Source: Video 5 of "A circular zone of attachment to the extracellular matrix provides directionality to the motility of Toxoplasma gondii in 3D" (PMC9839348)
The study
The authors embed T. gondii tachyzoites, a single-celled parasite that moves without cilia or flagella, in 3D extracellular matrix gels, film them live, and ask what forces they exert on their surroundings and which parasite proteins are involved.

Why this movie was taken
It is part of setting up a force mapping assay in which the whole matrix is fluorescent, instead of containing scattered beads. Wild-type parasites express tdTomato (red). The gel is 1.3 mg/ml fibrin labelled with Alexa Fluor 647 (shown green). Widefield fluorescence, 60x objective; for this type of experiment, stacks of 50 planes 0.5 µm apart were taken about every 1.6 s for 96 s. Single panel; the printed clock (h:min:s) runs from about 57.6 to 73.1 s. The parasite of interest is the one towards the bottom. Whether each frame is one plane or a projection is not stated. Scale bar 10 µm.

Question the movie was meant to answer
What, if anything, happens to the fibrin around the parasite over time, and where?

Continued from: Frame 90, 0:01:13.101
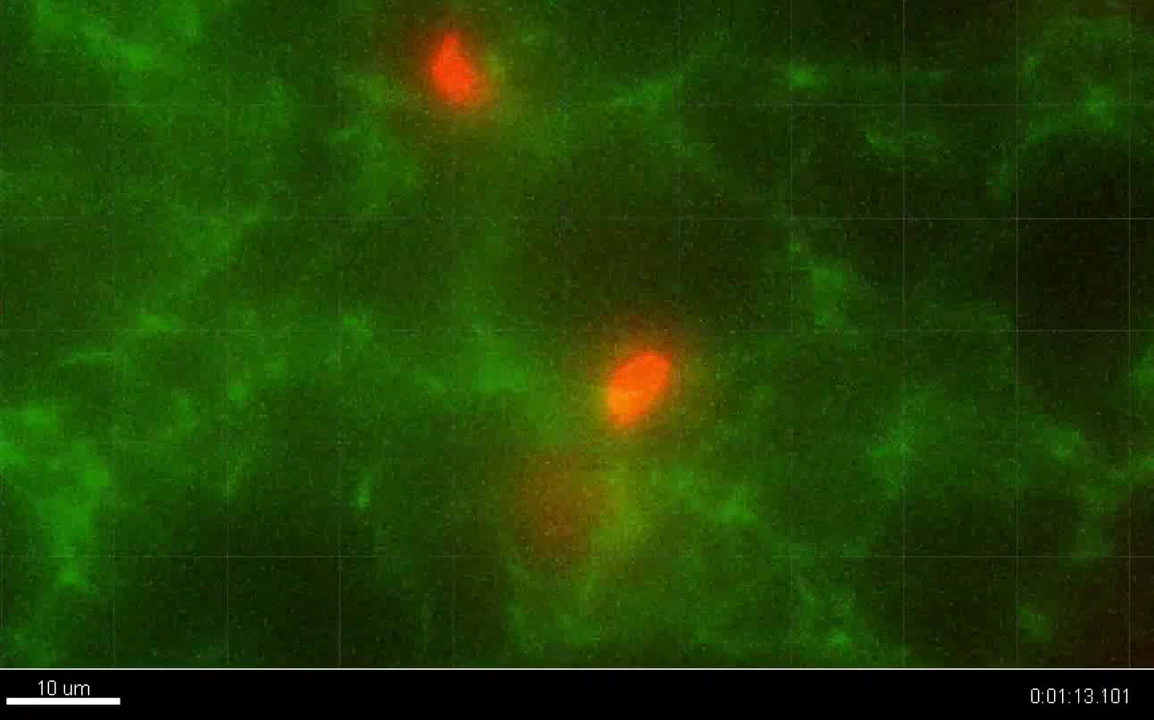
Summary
From other work, tachyzoites glide by using MyoA and actin to drive surface adhesins rearward against the matrix, so gripped fibrin should deform. In this clip, the tachyzoite of interest began as a defocused tdTomato haze beside a dense fibrin tract (57.6 s). From about 61 to 66 s its signal shifted from side to side in steps matching the stack interval, fitting rocking or corkscrewing, depth changes, or two overlapping sources. Meanwhile the tract and facing strands moved toward the cell, by about 1.5 µm at 63.8 s, and the tract's end then slipped back about 1 µm (65.3 s). At 67.9 s it moved inward again by about 0.8 µm. At 69.4 s, as the cell came into focus, the mesh over a wide area shifted inward by up to about 1.5 µm. It stayed displaced while the cell probably glided about 4 µm toward the second parasite (70.5 s), then partly recoiled from 72.2 to 73.1 s as the cell turned with little travel.

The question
Largely answered. Fibrin is drawn toward the parasite's neighbourhood and released again, in two episodes: a gradual one up to 63.8 s, mostly within 25 µm, and a stronger one at 69.4 s reaching beyond 25 µm. Fibrin on the tract side and between the two parasites moves most; the opposite flank and far edge move little. Movement from several sides, near-still intervals between, a hold across two samples and partial recoil all favour pulling over pushing, drift or focus change. Limits remain: fibrin touching the cell is too blurred to follow, the second episode converges somewhat to the tract side of the cell, and one view cannot follow strands in depth. The site of force on the cell and the molecules responsible cannot be identified here.

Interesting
1. A fibrin streak beside the cell brightened as the mesh moved inward (69.4 s), stayed dense as the cell left, and lost about half of that gain by 73.1 s. Compaction at a grip followed by elastic relaxation would fit; moderate-to-low confidence, because depth also affects brightness. Displacement mapping of whole stacks, with MyoA-deficient parasites and motility inhibitors as controls, would test this.

2. The dimmer source, about 10-11 µm behind the bright body, may be another, deeper parasite, which would mean some apparent rocking, and perhaps some pull, came from two cells. Moderate confidence that it is separate, low on its identity. Tracking both signals through depth would settle it; shed membrane could be checked with a surface label.

3. The second parasite moved about 1 µm at 69.4 s and partly back by 73.1 s, and the fibrin beside it moved nearly as far, with a similar return. It was probably carried partly by the gel, an indirect sign of how far force travels through fibrin, though it may also have pulled or glided itself. Tracking it relative to nearby fibrin in 3D, or repeating this beside dead parasites, could distinguish these.

